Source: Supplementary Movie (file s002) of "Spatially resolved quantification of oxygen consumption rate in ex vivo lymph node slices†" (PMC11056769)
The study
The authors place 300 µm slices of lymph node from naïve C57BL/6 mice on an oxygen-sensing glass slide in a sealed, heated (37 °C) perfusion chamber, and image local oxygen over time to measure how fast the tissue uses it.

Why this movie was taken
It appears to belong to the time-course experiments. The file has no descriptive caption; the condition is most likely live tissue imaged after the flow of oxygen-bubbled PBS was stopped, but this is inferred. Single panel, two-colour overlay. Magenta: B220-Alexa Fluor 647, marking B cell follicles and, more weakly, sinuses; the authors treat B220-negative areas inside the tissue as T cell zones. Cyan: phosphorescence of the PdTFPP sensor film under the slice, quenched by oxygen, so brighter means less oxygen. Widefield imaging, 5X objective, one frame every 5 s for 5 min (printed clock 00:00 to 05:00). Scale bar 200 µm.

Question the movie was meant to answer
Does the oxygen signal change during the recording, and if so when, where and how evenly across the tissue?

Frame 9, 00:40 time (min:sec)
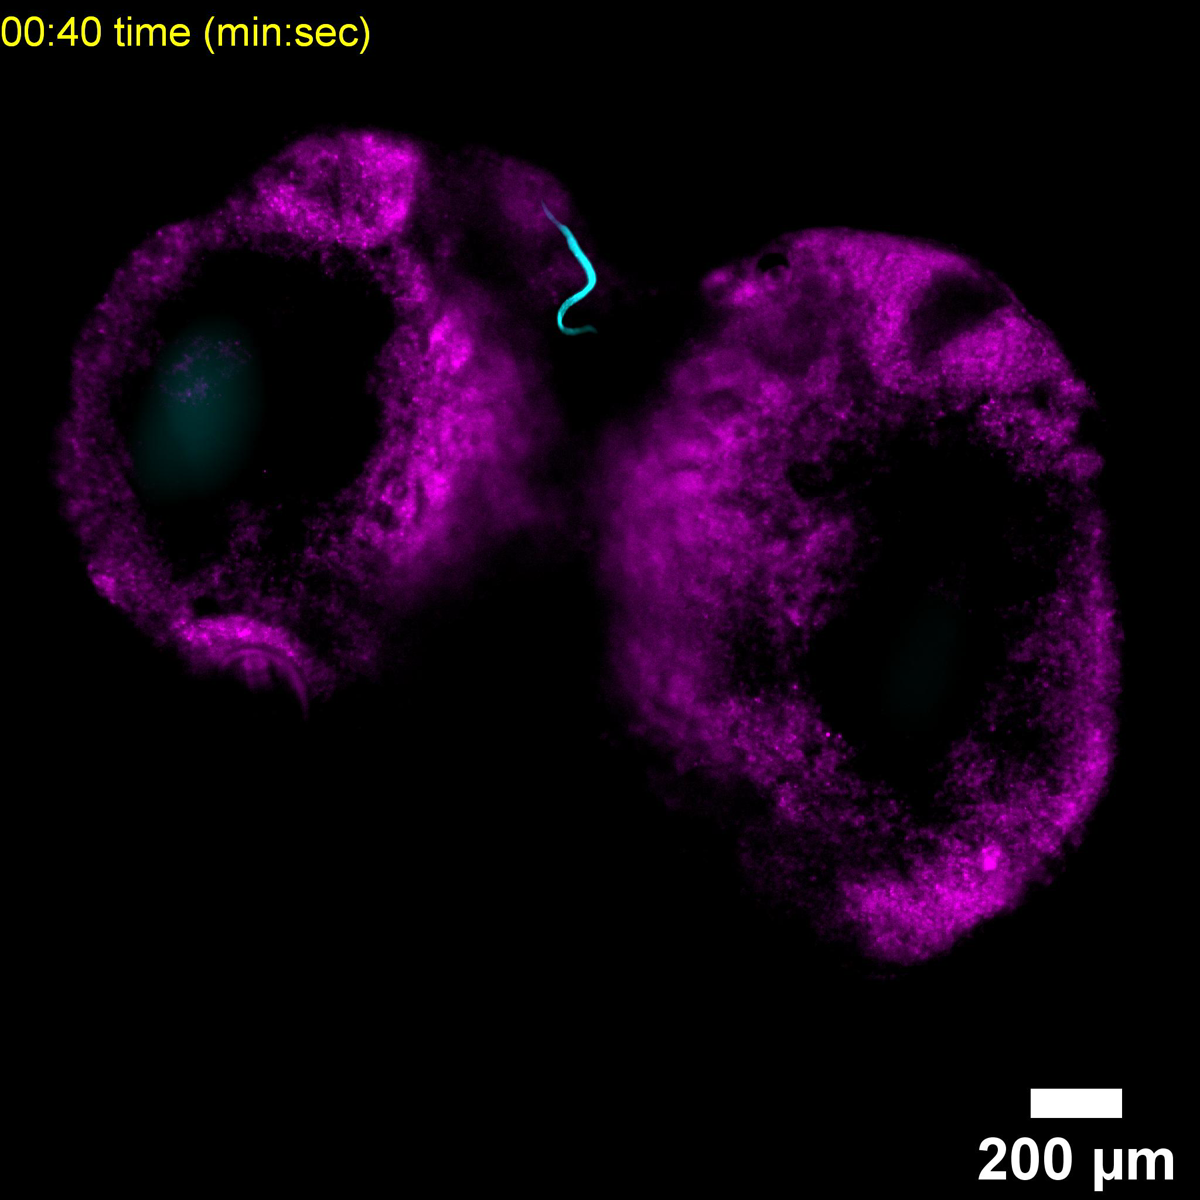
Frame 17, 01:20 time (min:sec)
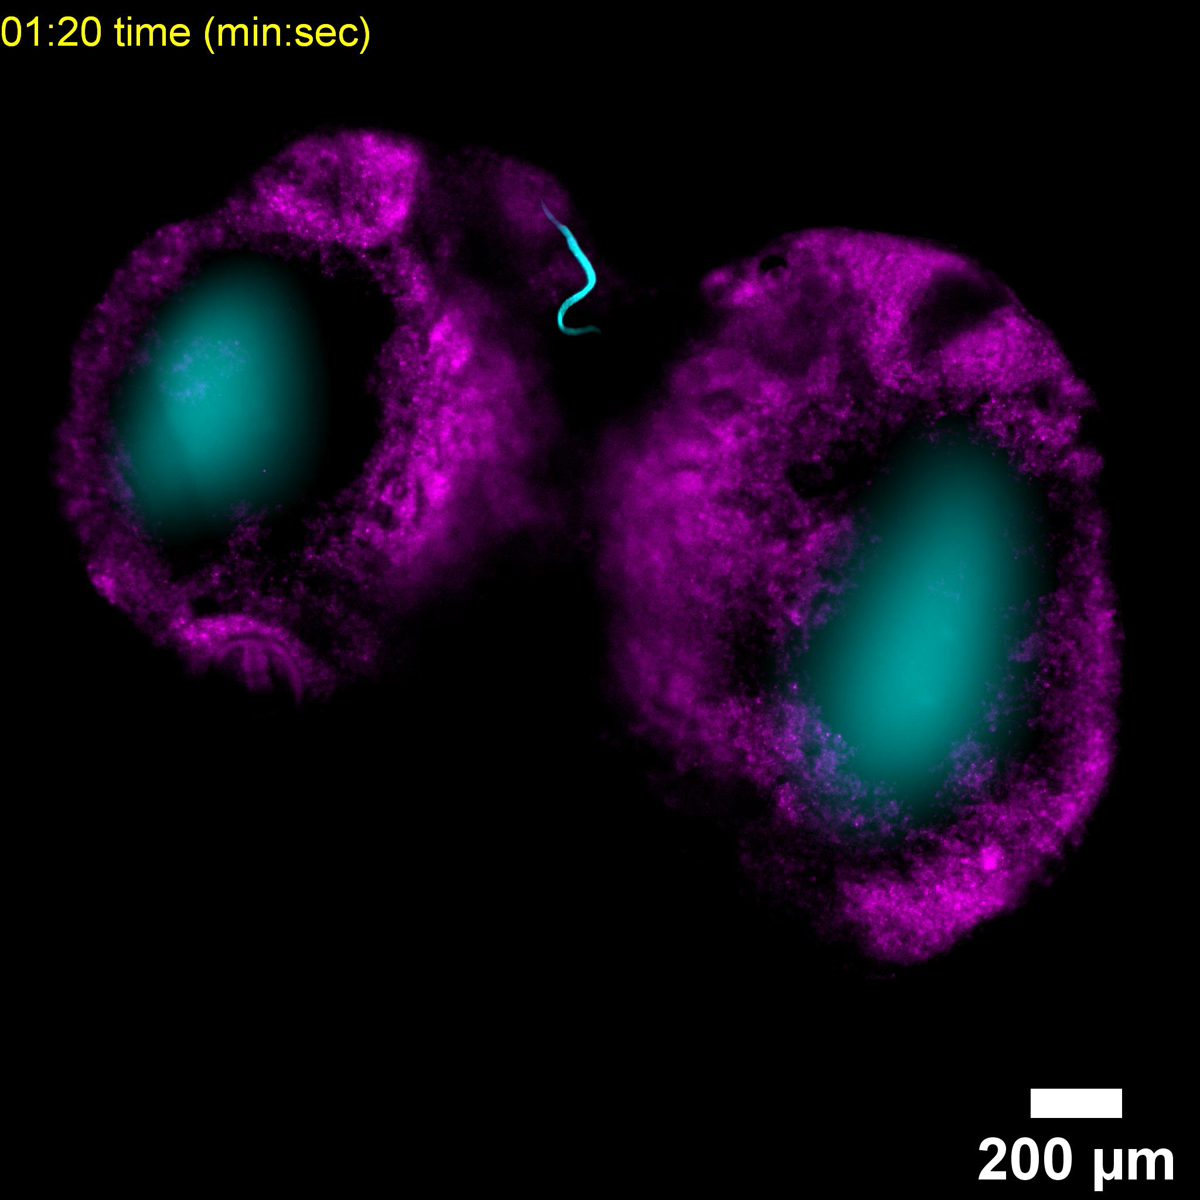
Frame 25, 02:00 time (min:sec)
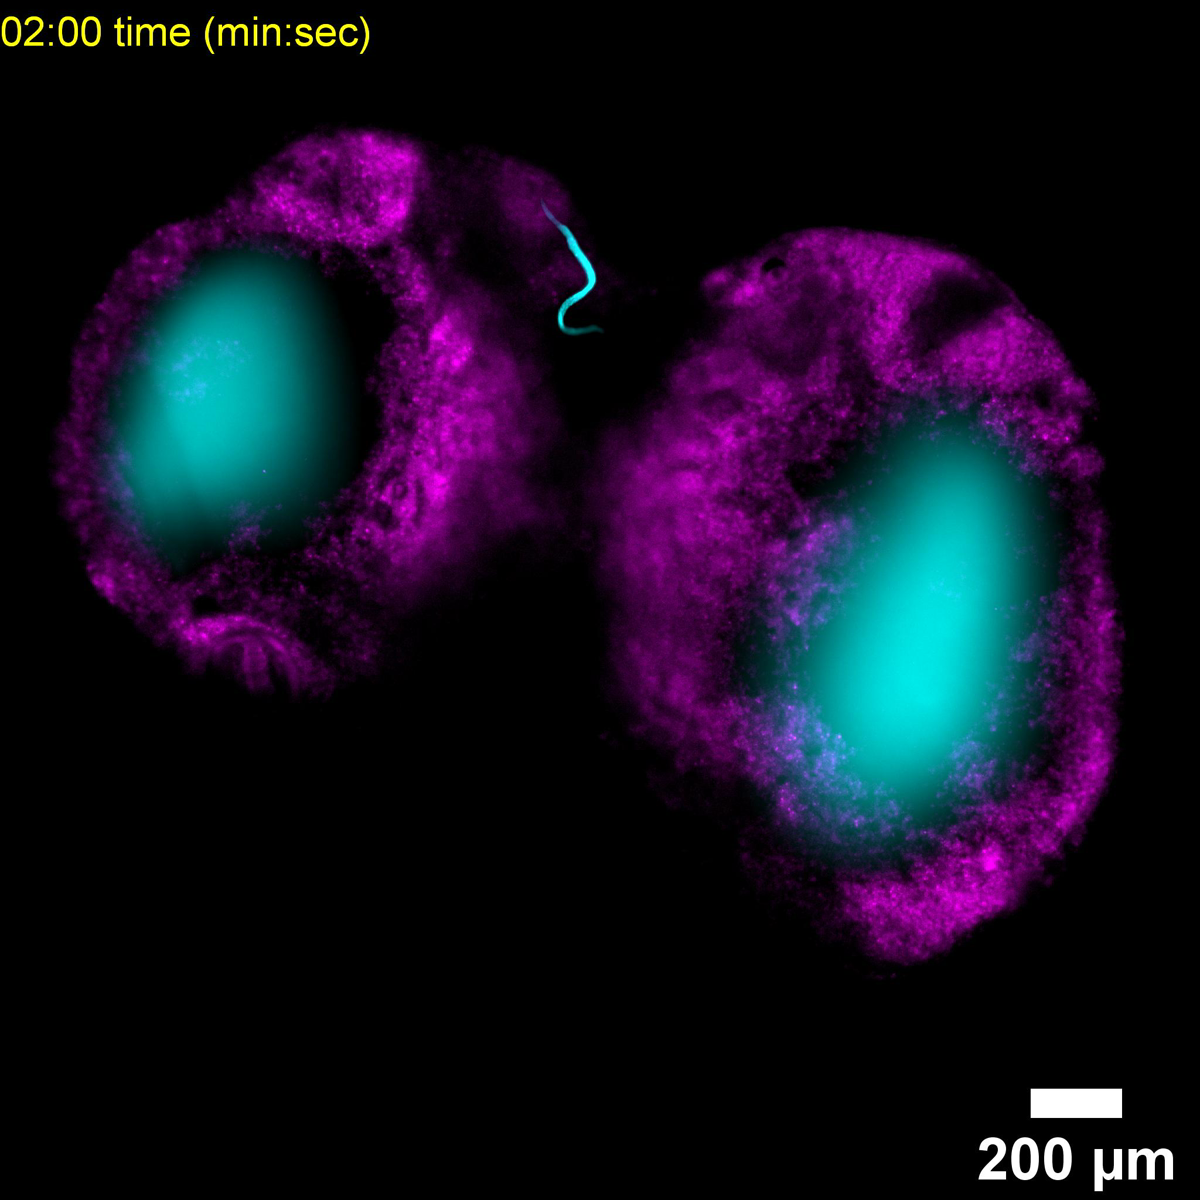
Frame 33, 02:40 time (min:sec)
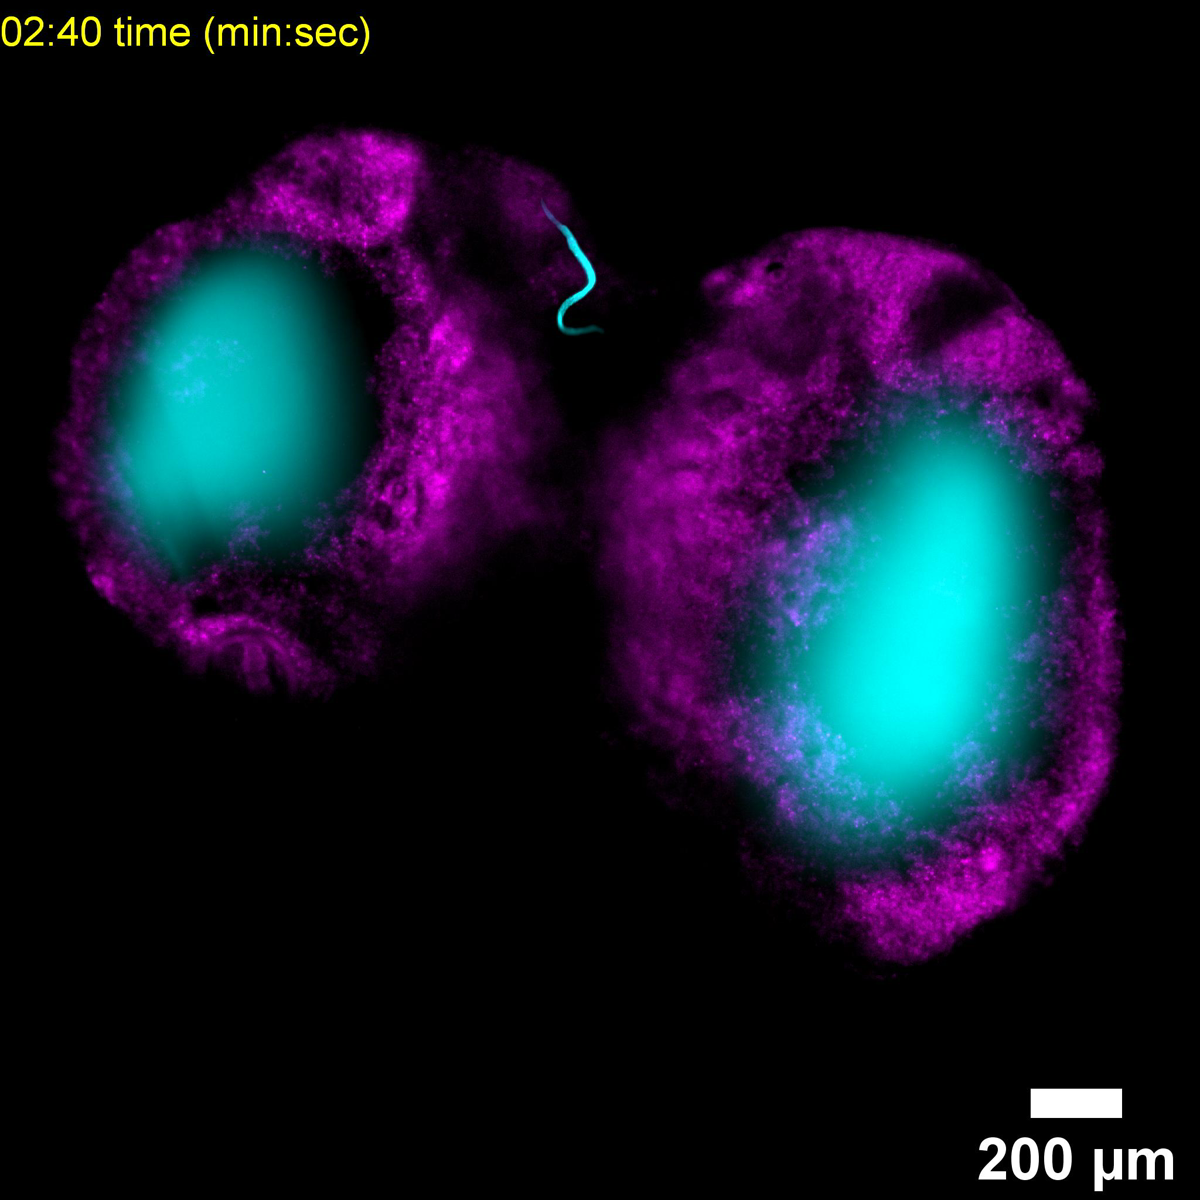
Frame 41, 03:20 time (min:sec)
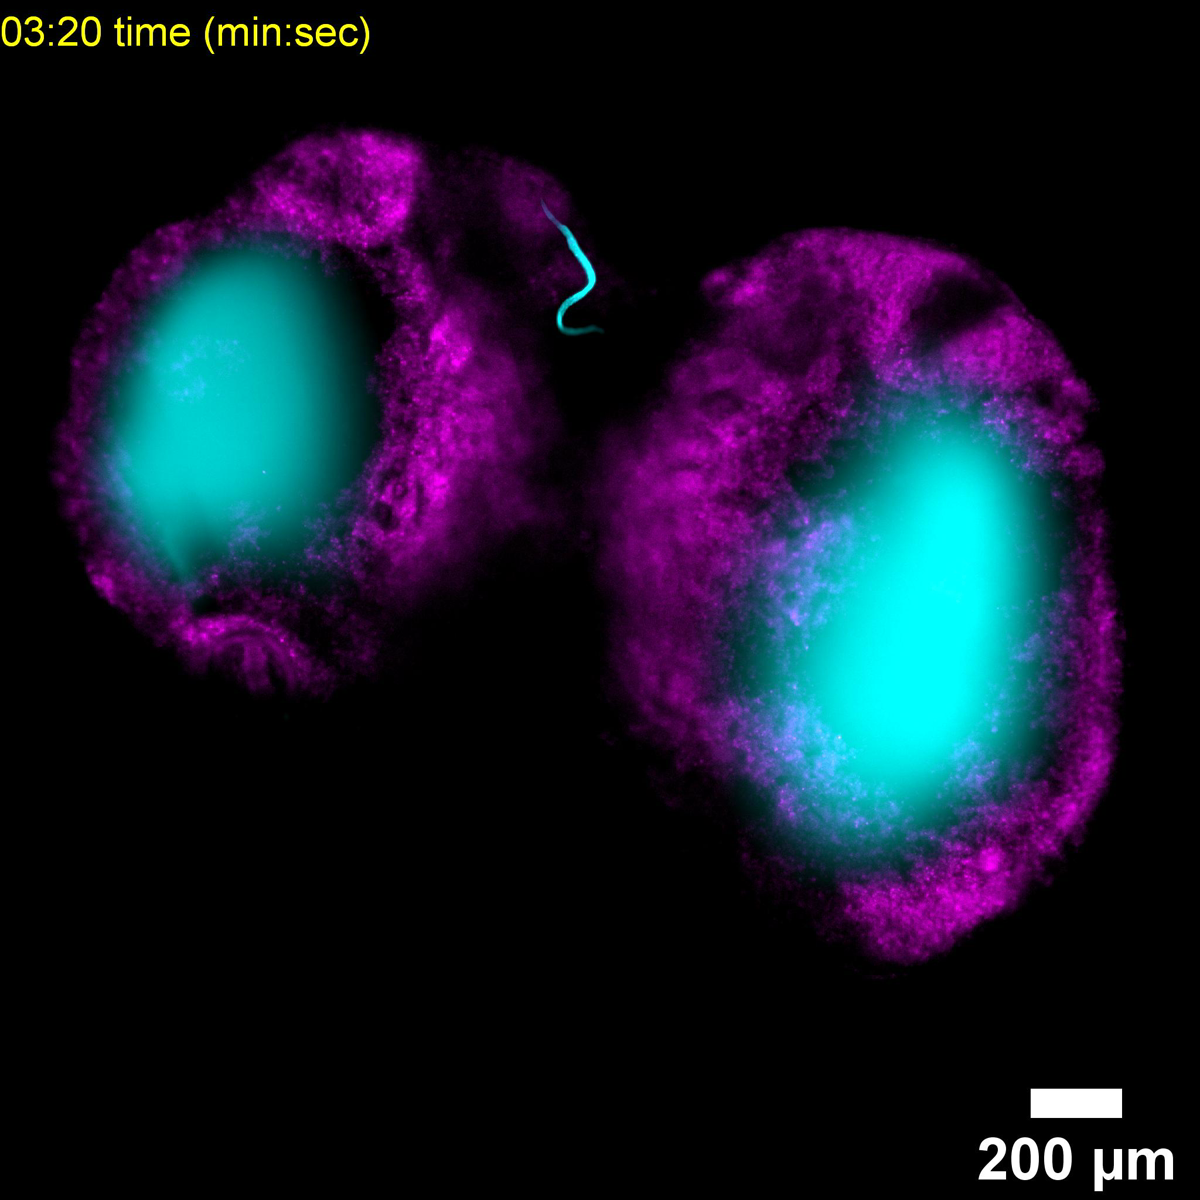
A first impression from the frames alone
Tissue facing the neighbouring section stays oxygenated widest and longest, the reverse of what two consumers sharing a gap should do. Seen: both depleted zones sit away from the side facing the neighbour. At 05:00 the undepleted margin there is roughly 300-400 µm wide, judged by eye against the scale bar, against roughly 100-200 µm on the outer flanks. Known: two respiring tissues competing for the same trapped medium should exhaust the gap first, and similar respiration with edge supply should give similar oxygenated margins. Also seen: B220 on the facing flanks is soft and defocused, while the B220-positive tissue that becomes depleted beside the larger core is sharply speckled. Inference: the facing flanks may be lifted off the film or thinner, letting medium under the slice. Alternatively they may be hilar or medullary tissue with open sinuses and fewer respiring cells. If contact with the film decides which B cell regions look hypoxic, B/T comparisons are biased.

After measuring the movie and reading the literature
Lymph node sides facing each other stay oxygenated
In one two-lobed lymph node slice, the flanks facing each other kept a band without severe oxygen loss that was three to eight times wider than on the outer flanks, largely because the fast-respiring T cell zones lie far from the gap; the cause of the remaining lopsidedness is untested.

Two lobes of a lymph node slice lie side by side, joined or nearly joined, probably held in agarose. After flow stops, oxygen runs out first in the dark, B220-negative T zones and depletion spreads outward, unevenly. In 2 of 2 lobes of this one slice the facing margin at 05:00 is wider: 407 and 295 µm against 66 and 84 µm, or 342 and 175 against 43 and 54 µm with a stricter outline. Drift does not produce it and the killed slice shows no depletion. The observation, including soft B220 on the facing flanks, is confirmed.

Its cause has not been tested: there is no z-stack, flipped slice or marker other than B220. What can be measured is where the T zones lie. They begin 406 and 518 µm inside the facing edges but 118 and 173 µm inside the outer edges, and depletion passes their borders at least as far toward the neighbour as away, within about 10 µm. The supposed paradox assumes that both sides respire equally, whereas the paper's main result is that T zones consume fastest. A rough model agrees in direction: equal respiration exhausts the gap, T-only respiration leaves wide facing margins. But T-only depletes less than half the observed area, and no single B cell rate I tried gave both area and asymmetry. The facing B220 tissue may therefore respire less, be thinner or touch the film less.

The other live movie does not establish the pattern: the upper part of its gap depletes, the lower does not, and T-zone position explains its map no better than uniform respiration. The paper's figures show lobes that merge and lobes that stay apart.

A remainder is real but unexplained. In 4 of 4 large T zones depletion starts 104-301 µm off centre, away from the neighbour in three and sideways in one. One lobe of the second movie has margins of 52 and 353 µm at top and bottom with an equally deep T zone. Blurred tissue depletes later after allowing for edge distance, T-zone distance and brightness in 2 of 2 live movies. Lift or thinness would fit, and the paper assumes both negligible. Against it, a lift wedge in the model did not shift the starts, outline sharpness did not follow the margin in this movie, brightness was linked to onset more strongly than blur, and blur also marks tissue type.

Conclusion: a real asymmetry in one slice, largely ordinary given T-zone position, with an untested remainder that cautions against regional comparison.

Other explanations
- Hilar or medullary flanks with open sinuses and fewer respiring cells (about 50% as contributor). For: ring and cord-like profiles and diffuse B220 near the gap; facing B220-positive tissue must respire less than the outer rim if one B rate cannot fit both; B220 brightness is linked to later onset. Against: it does not explain late depletion inside B220-negative tissue (left-lobe crescent reaches cyan 8 only at frame 51; lower s003 T zone reaches 3 at the end). Untested: no markers.
- Lifted or thinner flanks: see best explanation (2). Untested.
- Two equal consumers should exhaust the gap first: the equal-consumption model does, and part of the s003 gap does (upper 0 to 81, lower stays 0). Not what happens in s002.
- One-sided supply by residual flow or chamber direction (about 15%): flow direction is unknown and I cannot exclude it. The starts are not displaced in one common direction in either movie, which is weak evidence against.
- Display floor, bleaching or drift as the cause (under 5%): a check. The floor does hide mild depletion.

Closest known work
- PMC11056769 (source, opened), nearest: same T-zone localisation and dim periphery. Left over: the measured facing/outer asymmetry in one slice, the off-centre starts, and the blur-onset link, none with a tested cause.
- PMC10882065 (opened at passages): sensor foil on head and neck tissue; uneven surface makes foil adhesion harder and may alter readings, such areas were excluded. Same contact concern, but through loss of an airtight seal and in other tissue.
- PMC3719126 (opened at passages): planar optode of coral beside algae, lowest oxygen at the interface. The first reader's expectation in another system.
- Search for optode contact artefacts: no slice paper among the titles and openings shown.

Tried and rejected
- Equal consumption: bridges the gap.
- T plus B consumption: no tested single B rate gave area and asymmetry together.
- Lift wedge: widens facing margins (309/87, 340/83) but with area 0.91 against 1.44 mm² and starts still at the T centroid.
- Outline sharpness as a tissue-independent focus measure: no relation in s002.
- First model run used too low a rate and never depleted. Rates were raised to 5-14 µM/s, above the paper's 2.2 µM/s net rate; model results show direction only.
- Corrected from my first version: starts in s002 are not displaced away from the gap on both sides; the right one is sideways. The ratio is three to eight, not two to eight.
- A check failed for s003 lobe 2 and its lobe 1 angles are not used. Facing margins of s003 rays in checks are not used. A check returned nothing; a check was an empty script.

